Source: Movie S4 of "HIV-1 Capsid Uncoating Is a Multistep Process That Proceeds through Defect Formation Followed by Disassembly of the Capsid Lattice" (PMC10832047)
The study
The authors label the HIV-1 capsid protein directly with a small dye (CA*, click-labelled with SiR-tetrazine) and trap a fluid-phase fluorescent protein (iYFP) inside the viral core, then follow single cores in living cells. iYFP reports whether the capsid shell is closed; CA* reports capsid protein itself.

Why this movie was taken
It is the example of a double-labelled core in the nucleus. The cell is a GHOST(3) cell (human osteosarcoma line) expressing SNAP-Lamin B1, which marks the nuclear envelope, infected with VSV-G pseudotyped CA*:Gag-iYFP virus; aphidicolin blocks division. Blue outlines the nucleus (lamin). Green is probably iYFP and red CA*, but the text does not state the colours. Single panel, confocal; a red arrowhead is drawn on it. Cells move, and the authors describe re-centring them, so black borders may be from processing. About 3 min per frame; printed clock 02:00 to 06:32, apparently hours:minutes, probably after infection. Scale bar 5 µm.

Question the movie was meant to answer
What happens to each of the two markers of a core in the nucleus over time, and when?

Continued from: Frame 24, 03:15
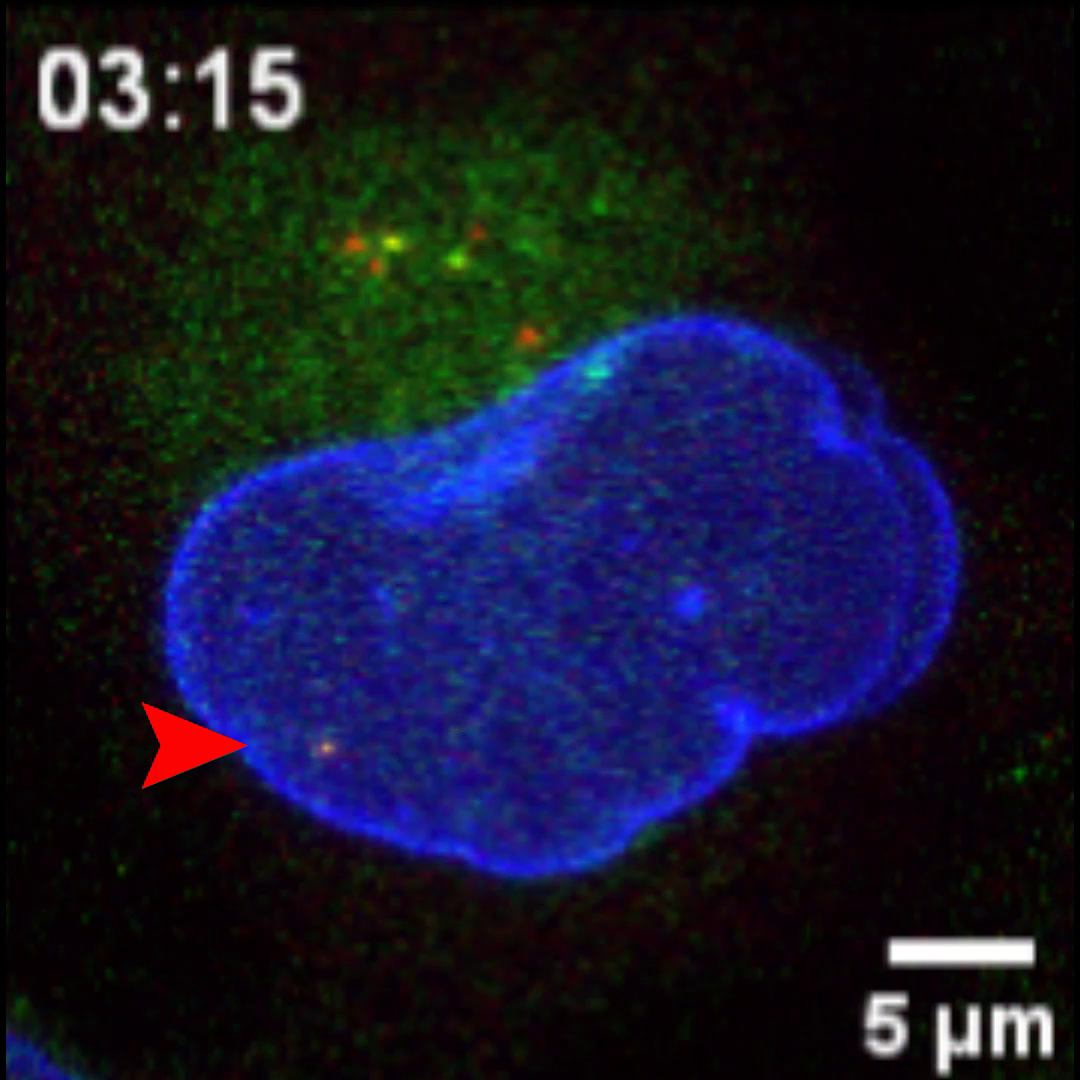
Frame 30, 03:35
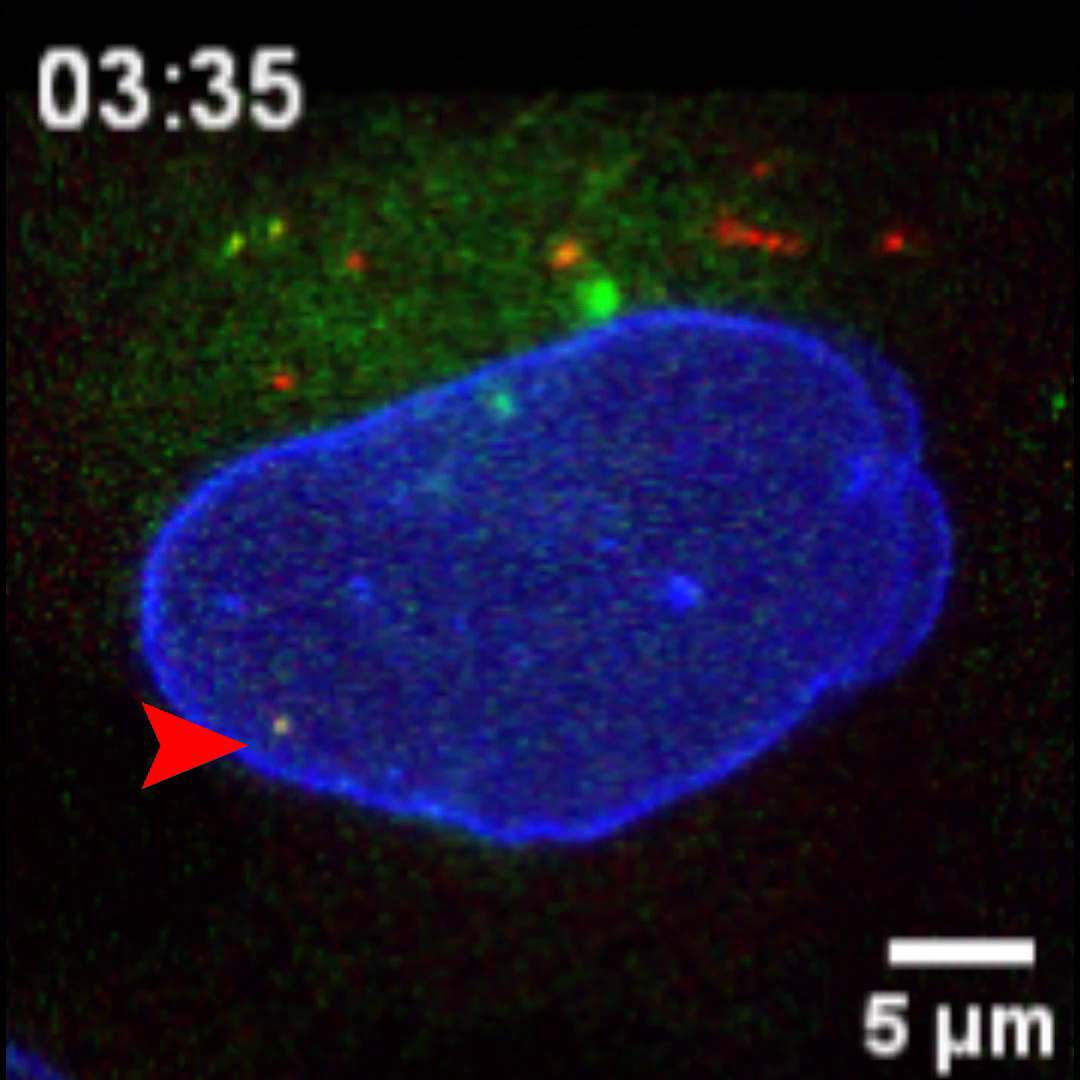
The core still holds CA* and iYFP in one punctum, so its shell has most likely stayed closed. The iYFP-weighted balance at 03:15 is gone by 03:18, and another at 03:32 reverses by 03:35. In both, CA* dips and returns while iYFP stays, so neither marks a breach or lasting capsid loss.

The nucleus relaxes: the kidney-shaped indentation largely opens by 03:18, and the opposing notch shifts, flattens and only faintly returns, leaving an oval. Cytoskeletal squeezing has probably eased. The foci rock by about 8° and return, and the core turns with them. It moves up to about 1.5 µm closer to the two nearest foci by 03:32, then partly back, and stays within about 2.5 µm of the rim, a tether with some give.

A second double-labelled punctum overlaps the nucleus at 03:18; similar ones lie at the envelope, then outside it, by 03:25. If they are one particle, it passed above or below. Carrying both markers therefore does not prove nuclear entry; the core's long confinement is better evidence.

A large, mainly CA* body persists beside the envelope from 03:18, perhaps an endosome or lysosome holding virus-derived capsid, or its dye, whose iYFP is quenched or degraded.

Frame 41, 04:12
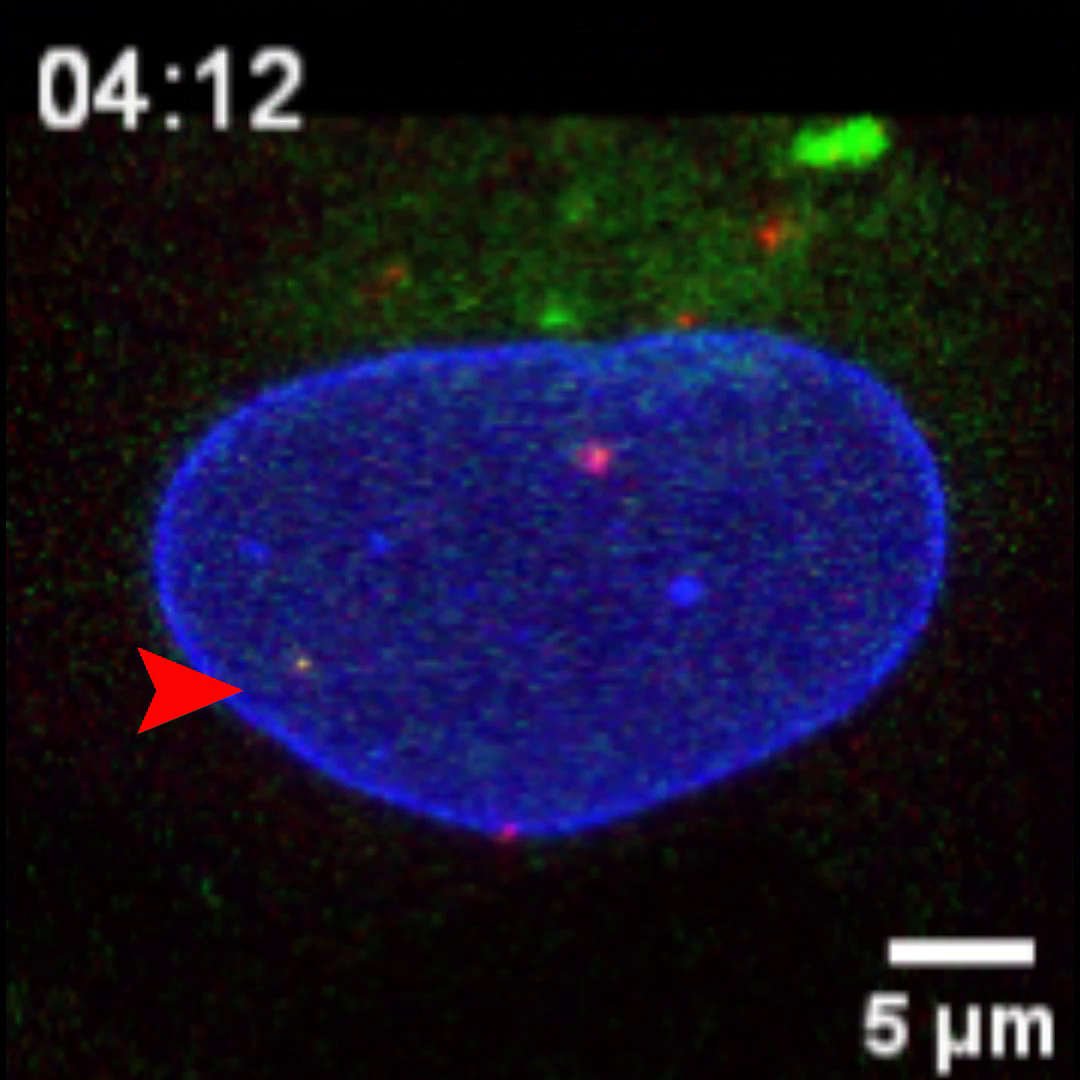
The core withstands a strong local deformation without losing iYFP. Around 03:59 the envelope folds sharply inward, and the cleft's tip comes to lie right against the core. The core is pushed roughly 1.5 µm toward one nearby lamin B1 focus, then returns most of the way by 04:06 as the cleft relaxes. Both markers stay in the punctum throughout, so the capsid shell has most likely remained closed.

This springy displacement supports mechanical coupling to deformable nuclear material, probably chromatin, but the close contact also keeps attachment to the envelope possible. The nucleus meanwhile rotates about 10° one way until 03:52, then more than 15° back, carrying the core with it. Its far end regains a single lamin B1 contour by 04:12, so the bulge there has probably subsided.

A larger, mainly iYFP punctum sits at the opposite envelope around 03:49 to 03:59, then overlaps the nucleus at every time point from 04:02 to 04:12, wandering by up to about 3 µm between frames. That is far more movement than the tethered core shows, so it is probably a particle sliding above or below the nucleus rather than a second core, and nothing shows it crossing the envelope.

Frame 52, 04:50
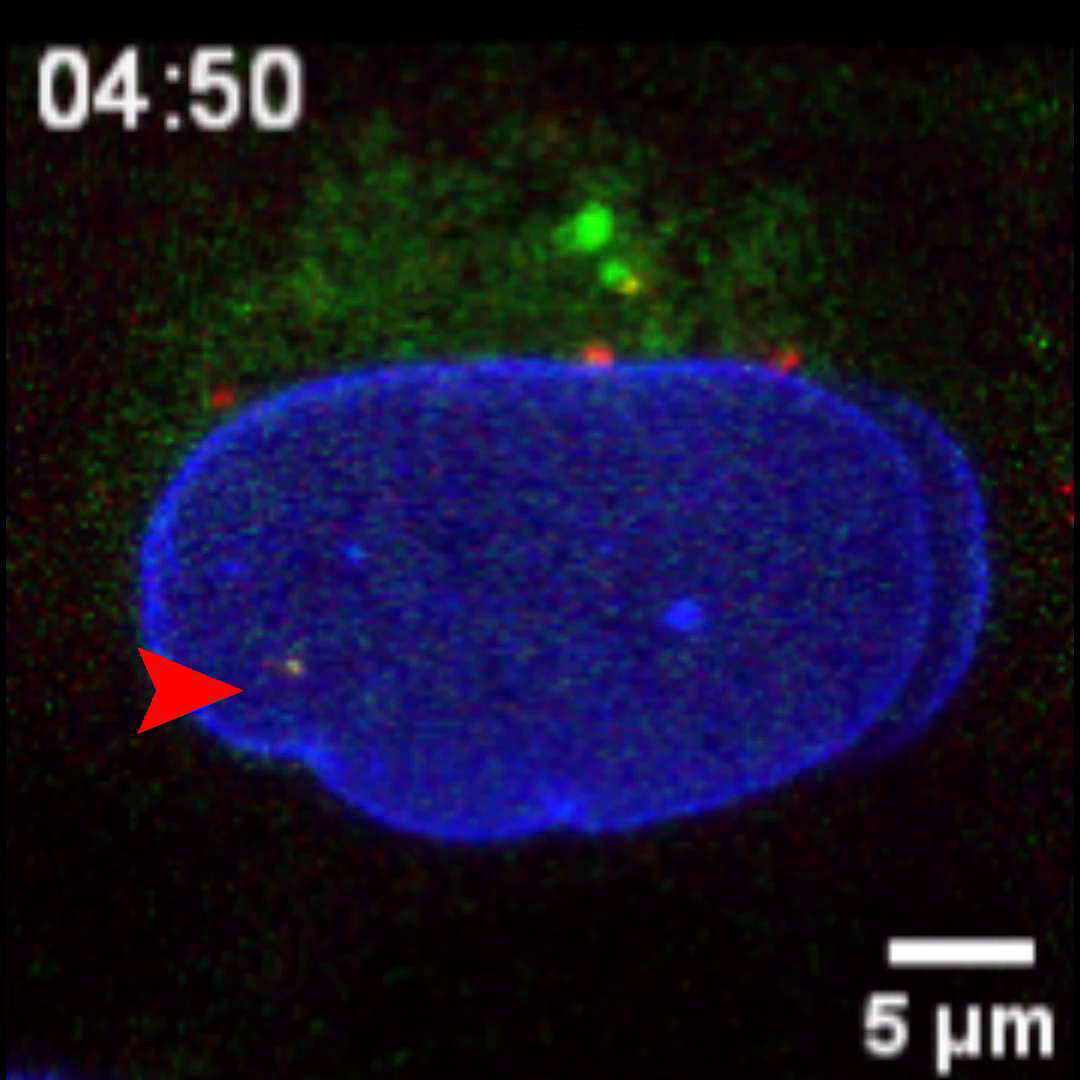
The capsid shell has probably remained closed for another 38 minutes: CA* and iYFP stay in one punctum at every time point, with only the usual flicker. This nuclear core has now kept its fluid marker for 2 h 50 min of observation.

The core also stays tethered. It slips up to about 1 µm away from the two nearby lamin B1 foci by 04:26, while the nucleus lengthens and the near and far foci separate by almost 1 µm overall. A fold beside the core appears at 04:33, flattens by 04:40 and returns more strongly at 04:47. With that second push the core moves about 1.3 µm back toward the foci, away from the fold, and partly relaxes by 04:50. Like a bead in a soft gel, it gives way to the fold without travelling off, which slightly favours anchorage to chromatin or a speckle over the folding envelope.

The far end's second lamin B1 contour returns at 04:33 and separates further by 04:50, so that bulge recurs.

The mainly iYFP punctum over the nucleus lies several micrometres away at 04:16 and is gone by 04:19, making a passing particle likelier than a tethered second core. iYFP-bearing puncta repeatedly gather along the cytoplasmic side of the envelope, without convincing entry.

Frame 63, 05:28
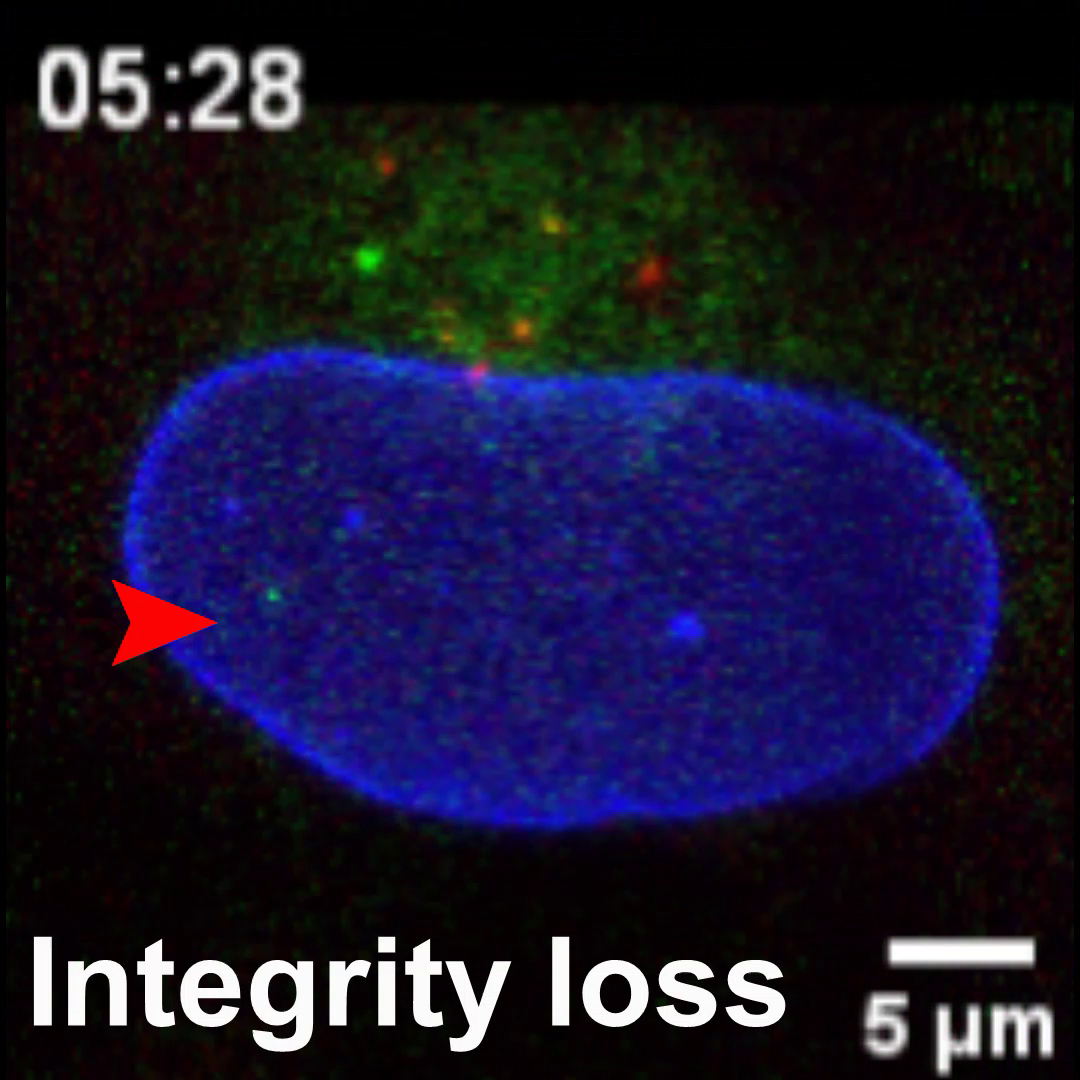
The core finally loses its integrity, having held both markers together for almost three and a half hours. iYFP and CA* are still together, at their usual strengths, at 05:24. By 05:28 iYFP has dropped to background while CA* is unchanged, and the authors caption this moment as loss of integrity.

A breached shell should release its fluid content first and keep its capsid protein, and that is what happens: iYFP escaped through an opening within about three and a half minutes, between one time point and the next, with no gradual leak visible beforehand. An earlier dip at 05:07 dimmed both markers together and recovered by 05:10, so it was probably focus. The opened core keeps its place among the lamin B1 foci, so it is still tethered. One frame cannot show whether iYFP stays away.

The envelope folds close to the core at 05:14 and relaxes by 05:17, before the breach. The core survived closer contact earlier, so strain from growing viral DNA, proposed in other work (PMC8169111), is an alternative cause. A mainly iYFP punctum over the nucleus from 05:00 to 05:14 later gives way to puncta at the envelope, without convincing entry.

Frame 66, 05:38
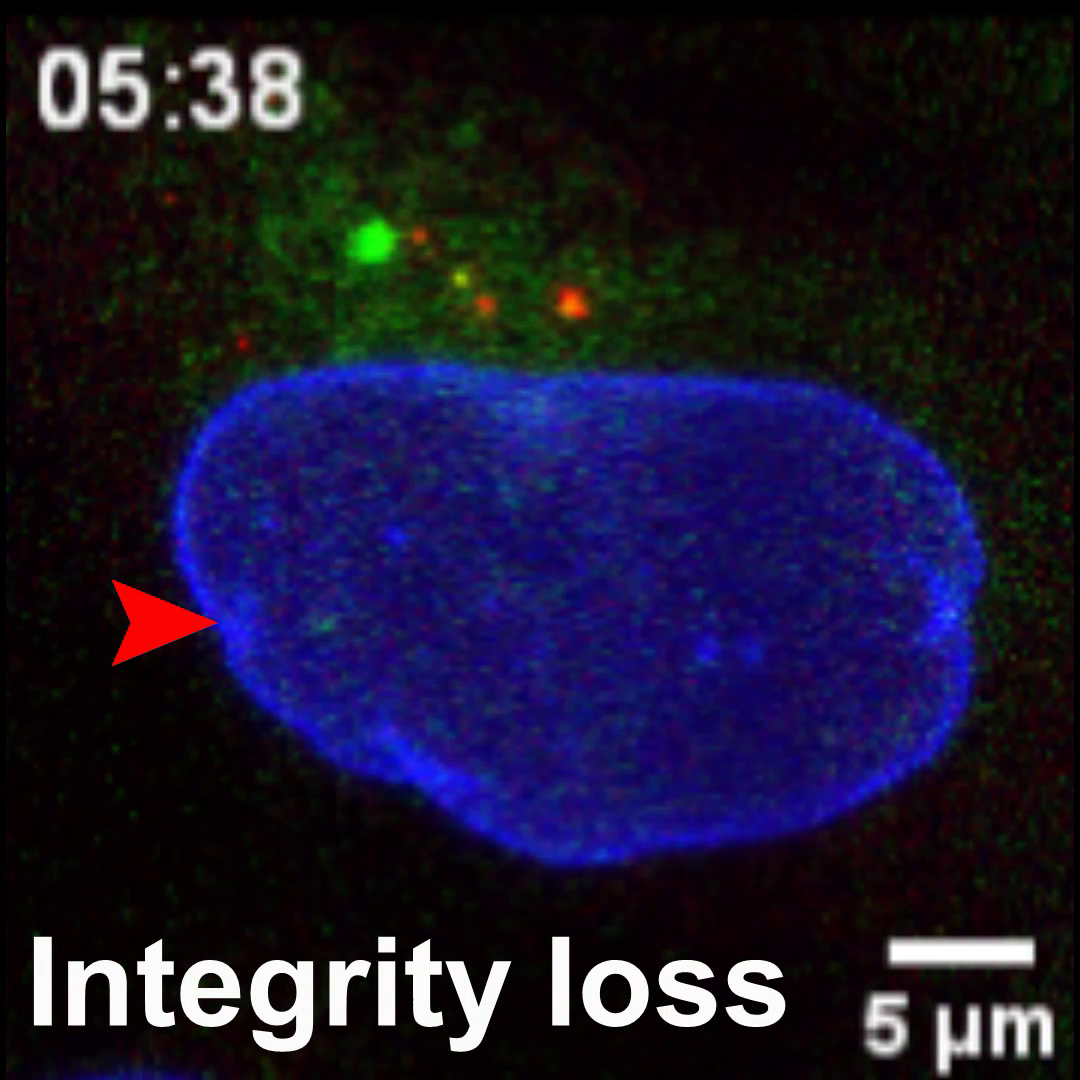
The breach now looks lasting: the core does not regain iYFP at any time point over the next 10 minutes. Particles outside still show iYFP, so general bleaching cannot explain its absence, and no earlier frame lost one marker completely while keeping the other. An opened shell whose fluid content diffused away is now the best explanation.

Capsid protein remains at the site. CA* is weak at 05:31, clearer at 05:34 and a little broader at 05:38, all within the flicker it showed before the breach. The lattice has therefore opened without measurable loss of subunits, as expected if a hole or crack formed rather than the whole shell falling apart. In other work, broken capsid shells that keep most of their capsid protein are seen in infected nuclei (PMC8169111). The opened core keeps within about 1 µm of its place relative to its nearest lamin B1 foci, so opening did not free it from its tether.

The nucleus shortens by about 2 µm as envelope folds form beside the core and at the far end. An iYFP-bearing particle overlaps the opposite envelope at 05:34 but is gone by 05:38, so entry is not shown.

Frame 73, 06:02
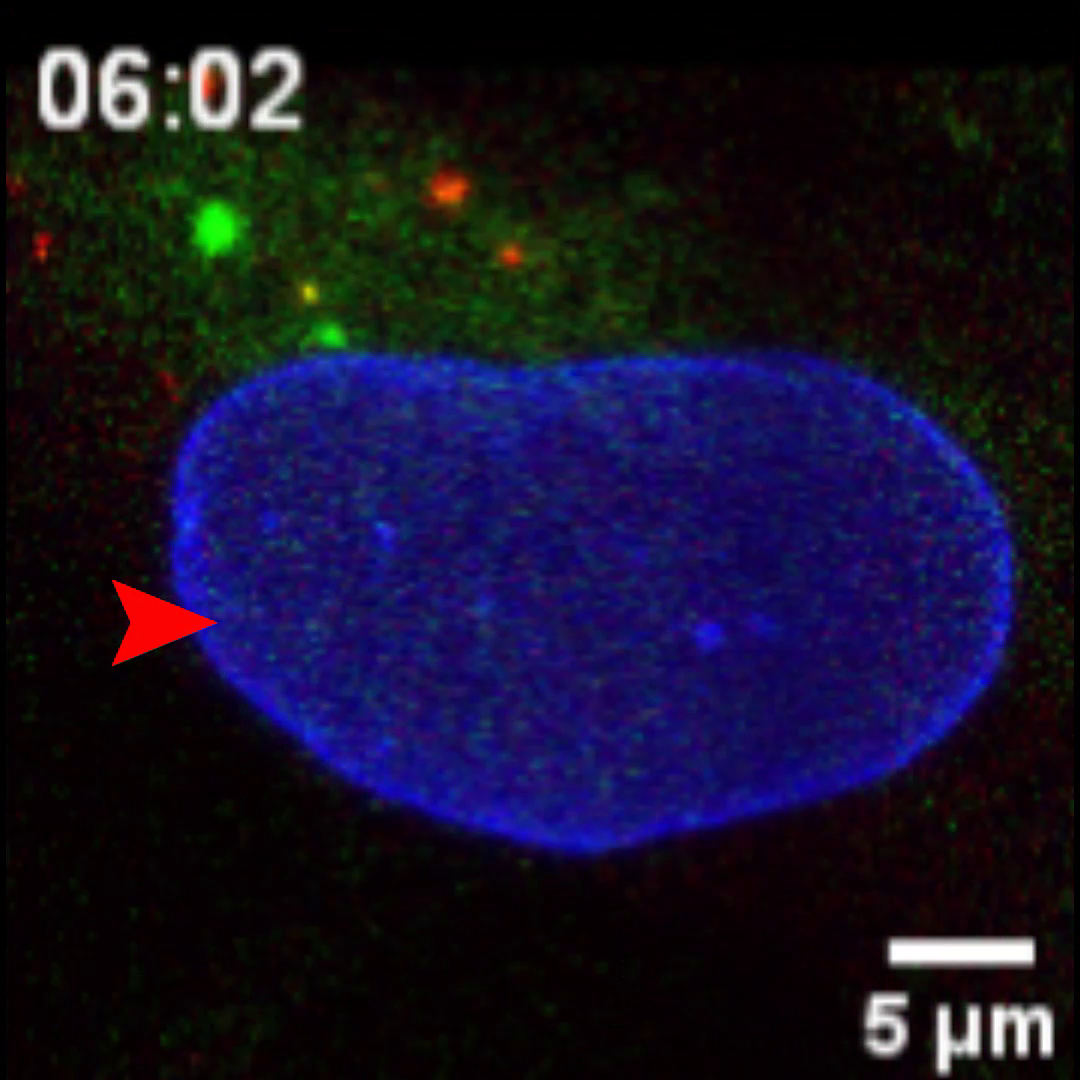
The opened core keeps its capsid lattice for at least half an hour after the breach. CA* persists at the same nuclear site through 05:58, flickering but on average as strong as just before the breach, so few subunits can have left. At 06:02 it falls close to background, and the "Integrity loss" caption is dropped. The lamin B1 foci are still sharp and CA*-bearing bodies outside still bright, so whole-nucleus defocus or bleaching is unlikely. Sudden loss of subunits would explain this, but one frame cannot exclude a small vertical shift of such a dim spot.

iYFP never returns, so the shell stayed open. Until 05:58 the opened core remains within about 1 µm of its place relative to the nearest lamin B1 foci while the folded envelope smooths into an oval, so the tether outlasted the breach.

In other work with GFP-tagged capsid, about half the capsid signal was gone some 8 minutes after the content marker (PMC13223229), so this opened shell is unusually long-lived by that measure.

Puncta carrying iYFP overlap the nucleus or its edge at 05:45 and 05:48 but vanish by the next time point, again suggesting particles passing above or below.

